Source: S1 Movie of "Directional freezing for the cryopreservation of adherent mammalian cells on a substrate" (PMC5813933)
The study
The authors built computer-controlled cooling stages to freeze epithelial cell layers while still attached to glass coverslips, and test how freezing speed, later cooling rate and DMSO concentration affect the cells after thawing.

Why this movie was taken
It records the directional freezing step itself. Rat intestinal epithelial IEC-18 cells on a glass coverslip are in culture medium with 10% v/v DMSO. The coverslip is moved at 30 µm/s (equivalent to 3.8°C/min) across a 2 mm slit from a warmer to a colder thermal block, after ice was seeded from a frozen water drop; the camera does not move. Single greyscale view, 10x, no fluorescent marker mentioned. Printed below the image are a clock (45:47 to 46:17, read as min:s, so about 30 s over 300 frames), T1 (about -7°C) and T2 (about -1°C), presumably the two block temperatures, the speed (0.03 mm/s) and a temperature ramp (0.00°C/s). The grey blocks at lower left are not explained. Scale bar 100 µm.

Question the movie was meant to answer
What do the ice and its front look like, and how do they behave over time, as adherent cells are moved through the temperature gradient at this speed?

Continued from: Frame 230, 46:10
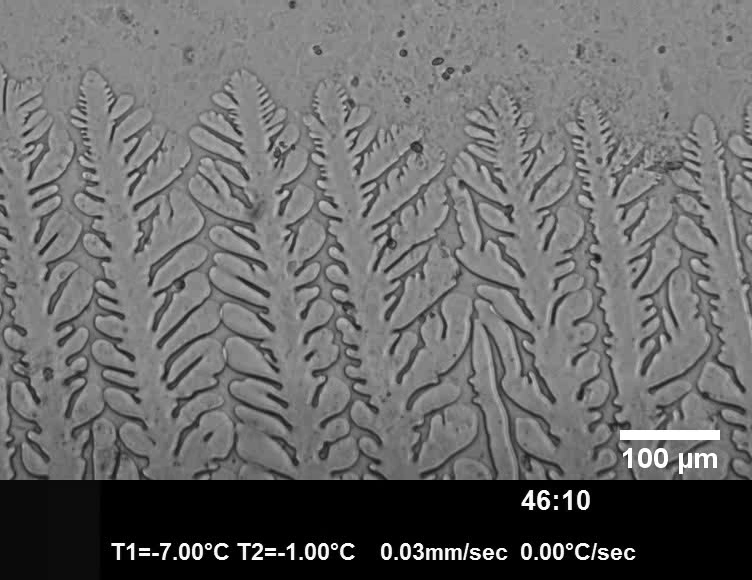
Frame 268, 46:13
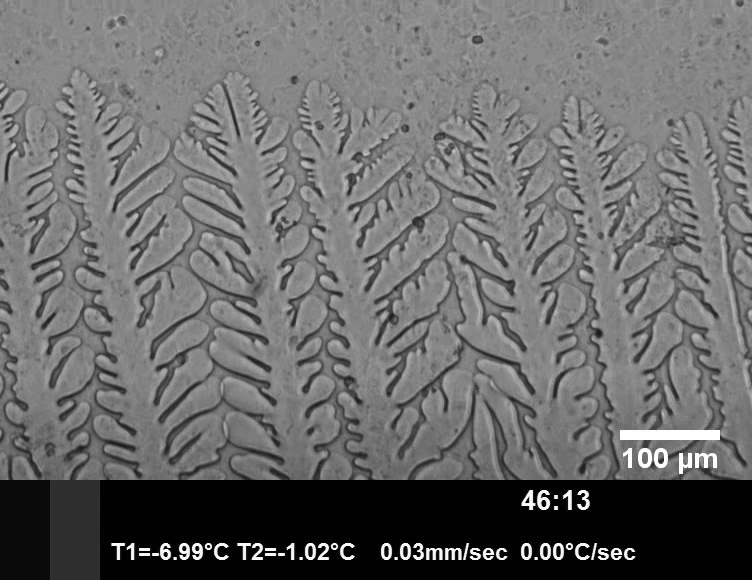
The leading dendrites are growing steadily, but some trunks are dividing at their apices. Just after the interval starts, a narrow groove opens near the apex of the second full dendrite. It lengthens to about 55 µm, its base riding with the glass while the apex grows on. It is probably a strip of DMSO- and salt-rich liquid left between two nearly parallel ice lobes. By the end, one lobe leads the other by about 12 µm, so the trunk is already favouring one leader. Another trunk divides after its apex grows over a dark particle: its groove starts at that particle, which may have disturbed the tip.

Attached specks ride about 73 µm toward the colder side while the main tips hold level and drift 10–15 µm along their lean. The front crosses a cluster of dark, rounded particles without scattering it: the particles keep their spacing as side branches grow around them, suggesting attachment. The large grainy patch is now enclosed well behind the tips, so any cells there probably face increasingly concentrated liquid. It does not discernibly shrink, and its slight apparent darkening could come from ice edges around it, so dehydration and intracellular ice remain unresolved.

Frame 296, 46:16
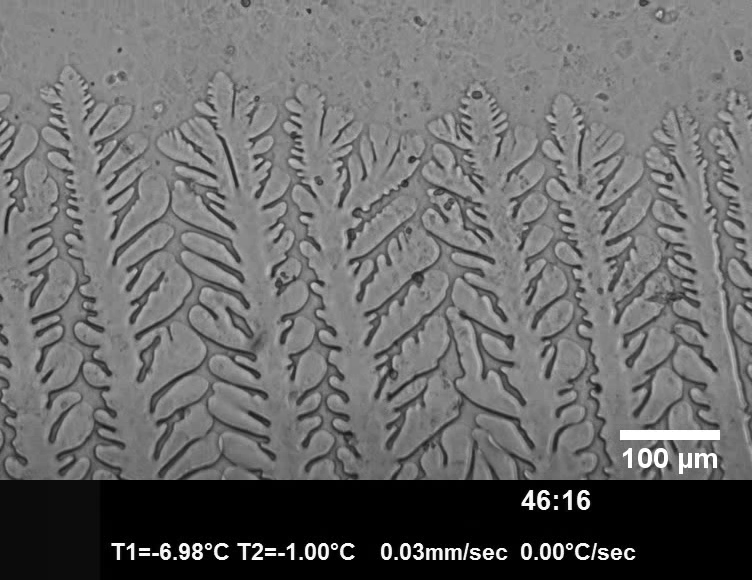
The ice front ends the movie still in near-steady growth, and the dividing trunks each keep a single leader. In the second full dendrite, the first groove's upper end now lies about 60 µm behind the tip, because the leading lobe outgrew the other. That leader has itself divided: a second groove, about 30 µm long, opens near its apex, and the lobe on one side is already falling behind. The trunk that split at an overgrown particle likewise continues as one lobe. The grooves probably hold DMSO- and salt-rich liquid, and they ride with the glass.

Attached specks travel about 54 µm toward the colder side while the main tips hold nearly level and drift 10–13 µm along their lean. One apex reaches and begins to cover a dark particle without visibly pushing it ahead. The rounded cluster keeps its spacing as ice branches close around it, again suggesting attachment.

Older channels keep their layout while small teeth on the lobes smooth away, suggesting coarsening more than rapid new freezing. The grainy patches show no clear shrinkage or darkening, so this movie resolves the ice the cells meet, but not their dehydration, intracellular ice or survival.

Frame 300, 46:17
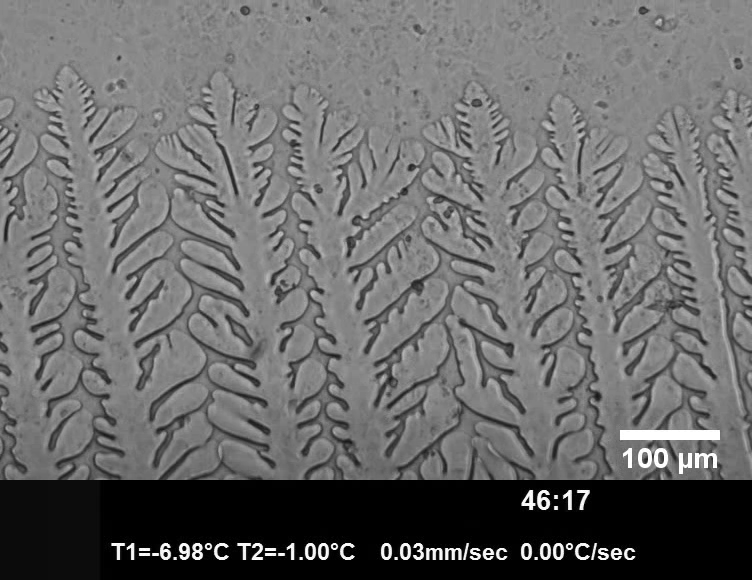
The ice front does not change its behaviour in this last half second: it grows into fresh medium about as fast as the glass carries attached specks toward the colder side, roughly 8 µm, while the main dendrite tips stay level. The dendrite that had just reached a dark particle now has its apex about 20 µm beyond it. The particle rides back with its neighbours and appears within the outline of the ice. It was therefore overgrown without visible pushing, probably because it is attached to the glass, and it did not noticeably delay the tip.

Both grooves in the second full dendrite also ride back without lengthening much toward the apex, consistent with a single surviving leader. Deeper channels and grainy patches keep their shape and darkness. The interval is far too short for much further cooling, so this adds no evidence about cell dehydration or intracellular ice.

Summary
Attached IEC-18 cells in 10% DMSO are drawn toward cold while extracellular ice grows the opposite way. Because ice rejects DMSO and salt, its front breaks into dendrites with concentrated liquid between them. In other mammalian cells, such liquid draws water out [PMC8594829]; here cell outlines are unresolved.

From 45:47 to 46:17 the leading tips stay nearly level while attached specks ride toward the cold, so ice growth balances transport. Established trunks persist and screen weaker branches: the fan stalls and is nearly enclosed by 45:50, the long finger is sealed in by 46:03, and its replacement has failed by 46:10. Trunk apices also divide repeatedly (45:48, about 45:58, 46:11 and 46:14), but each time one lobe falls behind and a single leader continues. Behind the tips the channel layout persists for 10 s while fine teeth smooth away, probably by coarsening. The visible ice is about 400 µm deep, probably spanning only about 1°C, so this view shows the start of freezing, not its later course. Attached particles are overgrown or enclosed without visible pushing or measurable delay of the tips.

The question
The movie answers the ice part of the question clearly. The front is dendritic, with main tips mostly 70–180 µm apart, side branches and narrow liquid channels. Comparing 45:47, 45:54, 46:07 and 46:17 shows a near-steady front whose main trunks persist while smaller branches compete. The growth speed is answered only partly: specks move near 20 µm/s by the printed clock and scale bar, not 30. The companion 20x movie gives about 17 µm/s in the same way, and the two scale bars imply a 2.8-fold change in magnification instead of 2. Calibration is therefore doubtful; if the stage truly moved at 30 µm/s, lengths given here are about one third too small. What the cells experience is not shown. Grainy patches pass into the ice (46:07 to 46:17) without discernible shrinkage or clear darkening, and one clump keeps its size and darkness for 10 s after being overgrown. The 20x movie shows a faint, closely packed cell layer ahead of the ice, so most cells here are probably too low in contrast to follow; dehydration, intracellular ice and survival cannot be judged.

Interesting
1. Wide and narrow gaps between trunks coexist for 30 s (about 170–180 and 90 µm at both 45:47 and 46:17), and newcomers fail in the wide one. Neighbouring cells may therefore meet solute and ice contact at different times. The pattern is clear; the effect on cells is a guess. Mapping post-thaw viability onto the recorded ice pattern would test it.

2. Ice overgrows attached particles without slowing (45:51–45:52), and one trunk's split starts at a particle it had just covered (46:12–46:13). Ice may pass above cells, leaving a liquid film, or press on them directly. Ice covers most of the view, yet only part of the water should be frozen so near the melting point, which favours thin ice over liquid, but this is a guess. I am fairly sure of attachment, but not of the particles' identity, of contact, or that particles cause splits. Confocal imaging with membrane and liquid-phase dyes would distinguish these.

3. Tips drift sideways along their lean, about 11° from the pull, while specks do not. A shared crystal orientation from the seed is likely; in simulations of other freezing solutions a misoriented crystal axis gives such drift [PMC10266019]. It might change spacing and cell exposure. Polarised-light imaging with repeated or oriented seeds would test both ideas.

